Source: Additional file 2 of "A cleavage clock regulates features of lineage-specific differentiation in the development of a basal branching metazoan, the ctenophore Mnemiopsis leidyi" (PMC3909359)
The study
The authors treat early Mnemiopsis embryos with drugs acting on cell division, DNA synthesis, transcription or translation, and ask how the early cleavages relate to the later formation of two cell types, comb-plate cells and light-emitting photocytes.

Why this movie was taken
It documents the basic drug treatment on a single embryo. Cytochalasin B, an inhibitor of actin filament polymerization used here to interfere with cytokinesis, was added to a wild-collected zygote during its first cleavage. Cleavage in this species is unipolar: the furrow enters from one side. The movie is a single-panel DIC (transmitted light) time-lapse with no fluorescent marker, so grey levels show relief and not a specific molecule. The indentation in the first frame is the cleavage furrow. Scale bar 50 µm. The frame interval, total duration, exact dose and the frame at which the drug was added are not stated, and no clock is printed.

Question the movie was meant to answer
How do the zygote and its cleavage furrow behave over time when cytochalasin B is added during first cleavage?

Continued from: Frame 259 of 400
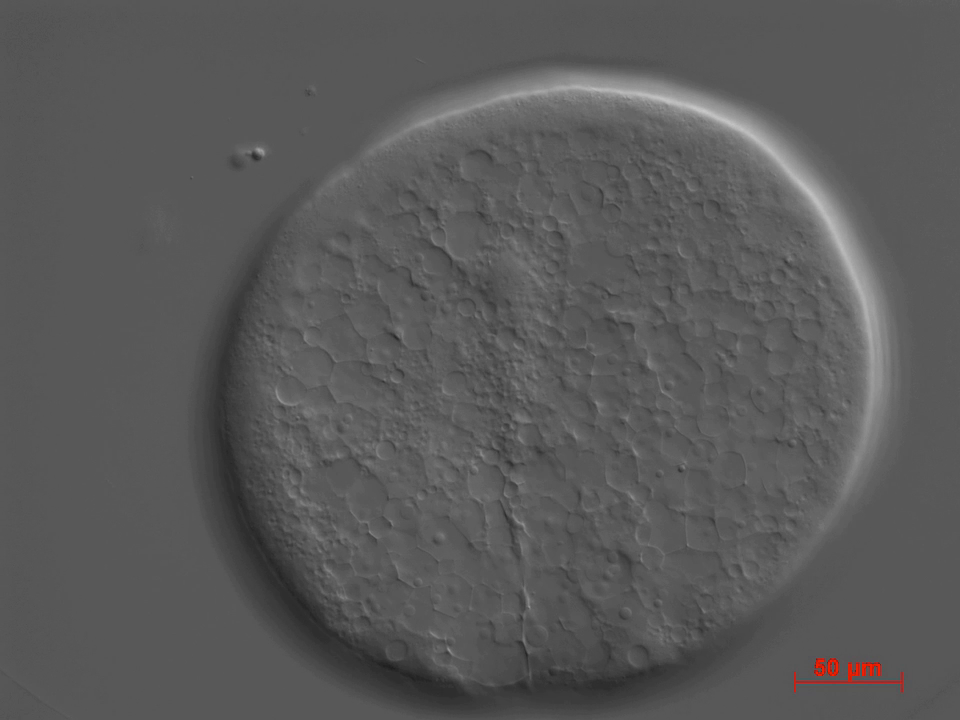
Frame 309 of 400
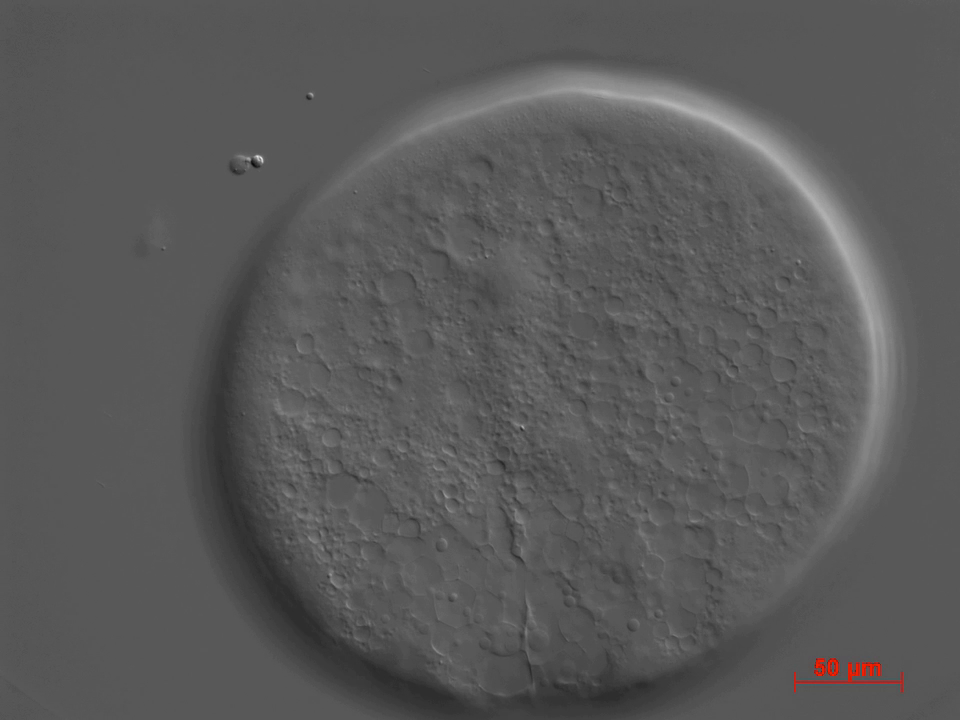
The remaining furrow is losing its visible continuity rather than simply shortening. Its inner end stayed at about 190 µm from the uncut cortex, but the seam, unbroken for most of this interval, then showed a short, knotted inner piece and a thin outer line with a gap of roughly 10 µm between, crossed at most by a barely visible line. Without actin renewal the apposed walls may be buckling, thinning or coming apart there. A wall that has merely tilted out of the optical plane would look the same: the large vesicle beside the seam vanished at about the same time, and the egg's rim kept blurring. The gap is therefore not yet proof that membrane has been lost.

Small granules have gathered beside the inner piece, while the column beyond it has become broader and less distinct, which fits continued mixing of ectoplasm into the yolk but is open to the same doubt about focus. The outer walls still meet near the surface. The cortex stays rounded and free of blebs, and no new furrow appears, so the egg shows no sign of cleaving again; nuclei cannot be followed here.

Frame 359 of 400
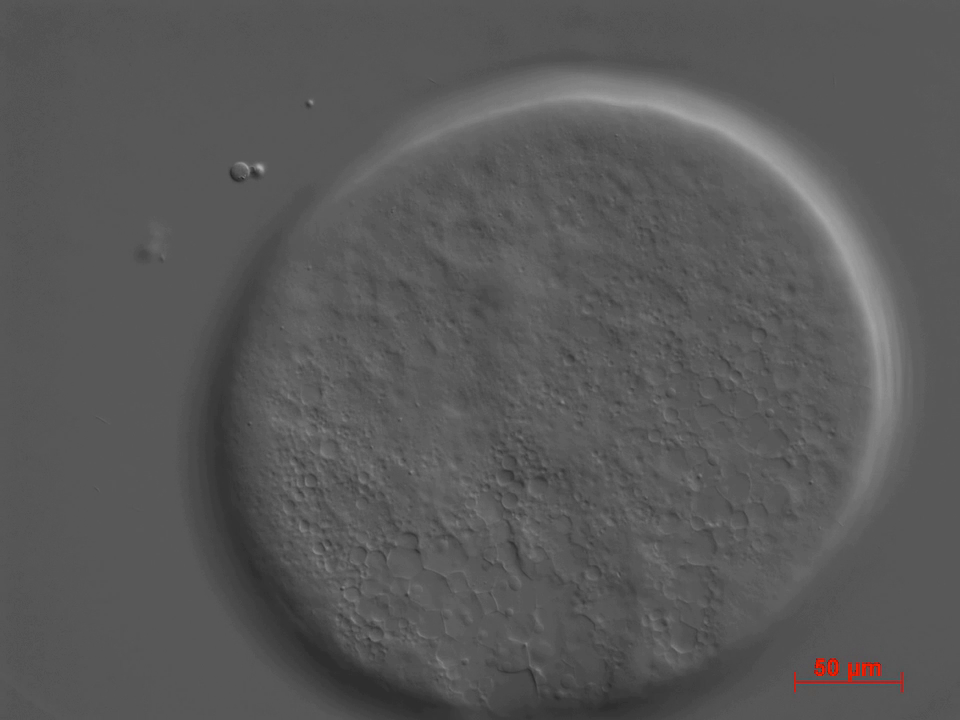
The first-cleavage partition is fading further, but it did not simply tear open from its middle. The gap between the inner piece and the outer wall did not widen steadily: in the middle of this interval a thin line joined the two pieces again, then faded, and the gap is now roughly 15-30 µm. At least part of the earlier gap was therefore wall that was thin, tilted or out of the optical plane, and the two halves cannot be said to share cytoplasm there. Since then the outer wall has shortened toward the surface, and its remnant is bent and forked, hard to tell from a vesicle border. Sharply outlined, polygonal yolk vesicles lie beside and partly within the gap, so a real loss of wall by now is plausible, probably by retraction or uptake of membrane.

The inner fragment stays in place, still about 20 µm long, capped by a cluster of granules and small vesicles. Farther in, the granular column has faded, but that half of the egg also lost focus. The visible cortex stays round and unblebbed with no new furrow, as expected of an undivided egg.

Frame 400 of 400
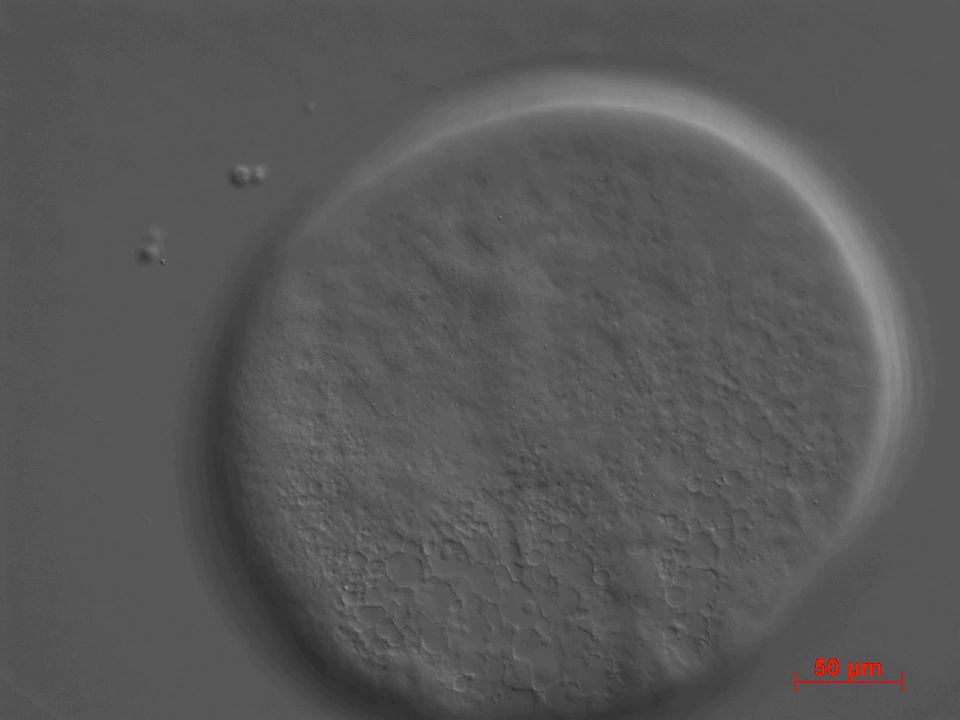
The zygote is close to being a single undivided cell again, with the first-cleavage partition reduced to remnants. The inner piece is still recognisable, about 20 µm long and more kinked than before. The forked outer remnant gradually became a zigzag that cannot be told from the borders of the polygonal yolk vesicles now lying along the old plane, and it has shifted toward the edge of view. Without actin renewal, the last apposed walls are probably being retracted or taken back in. The far half of the egg has lost sharpness and its rim stays blurred, so some wall may be hidden by focus, and mixing of yolk and ectoplasm across the plane is likely but not shown.

No blebs and no new furrow appear. Overall, the furrow stalled soon after the probable drug addition, its walls slid back toward the surface, and the remaining seam then faded without bursting open. In the same study's film of normal development, the furrow keeps its open head, cuts through the far cortex and is followed by a second cleavage. The contrast fits a need for continued actin assembly to complete and keep the cleavage, though one treated egg without a solvent control cannot exclude effects of handling.

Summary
A ctenophore zygote cleaves by one furrow cutting through a yolky egg. From other work, actin and myosin are thought to pull at the furrow tip while new membrane lengthens its walls. Here the furrow advanced about 18 µm in frames 1-16 and 27 µm in frames 16-31, carrying granular, probably ectoplasmic, cytoplasm at its head. Frames 32-36 lost focus, possibly as cytochalasin B was added. At frame 37 the cytoplasmic bridge was about 73 µm and the egg's outline abruptly larger, so filming was probably interrupted.

The furrow then advanced no further and the slot at its head closed. From frame 37 to about 208 the walls slid back toward the surface, roughly 12 µm in each of frames 37-71, 71-121 and 121-171, clearly more than the yolk beside them, and the outer notch disappeared. The clear seam began about 80 µm from the uncut cortex at frame 71, 118 µm at frame 121, 150 µm at frame 208 and 190 µm at frame 259. Sliding had stopped after frame 209. The remaining seam then faded and looked broken from about frame 297. At frame 400 a short inner piece and a zigzag outer trace were left.

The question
The furrow advanced, stalled, backed out and faded, leaving a nearly single-outlined zygote: advance in frames 1-31, stall with early retreat by 71, whole-wall withdrawal to about 208, then fading of the rest. No blebs, reopened cleft or new furrow appeared. In the study's film of normal development, the furrow keeps an open head, cuts through the far cortex and is followed by a second cleavage. This fits a need for continued actin assembly to complete and maintain cleavage.

The drug's arrival is only inferred from the loss of focus, so its delay is unknown, and without an interval there are no rates in real time. Only one treated embryo is shown, without a solvent control. Focus drifted steadily, most clearly after frame 209, so late loss of wall is less certain than the earlier withdrawal, and nuclear division cannot be followed.

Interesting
1. The walls withdrew as a closed sheet instead of peeling apart (frames 37-208). The slip was greatest at the seam and faded on both sides, as if the inner end had lost its anchor while the lobes rounded up. Fairly sure of the slide, unsure of its driver. What keeps the walls together is open, since ctenophore genomes are reported to lack components of cell-cell adhesion complexes (PMC7441587). Test: image a membrane dye in three dimensions, with endocytosis blocked or calcium lowered.

2. The granular column persisted beyond the retreating seam and looked wider by frame 259. Ectoplasm carried by the furrow may stay localised after cleavage fails, which could matter for inherited determinants. Moderately sure of persistence; the later spreading is confounded by focus. Test: label ectoplasm or localised RNAs and follow them after treatment and washout.

3. The egg's width stayed near 235-240 µm through frame 31, jumped to about 281 µm across the interruption, then rose slowly to about 293 µm by frame 208 and perhaps 300 µm later. Most of the increase was therefore abrupt, so a slowly softening cortex can explain little of it. The normal embryo's outline also widened by about a fifth during first cleavage. Fairly sure of the pattern, unsure of the cause: flattening, rolling and normal spreading all remain possible. Test: measure volume and cortical tension in treated and solvent-control eggs, uncompressed.

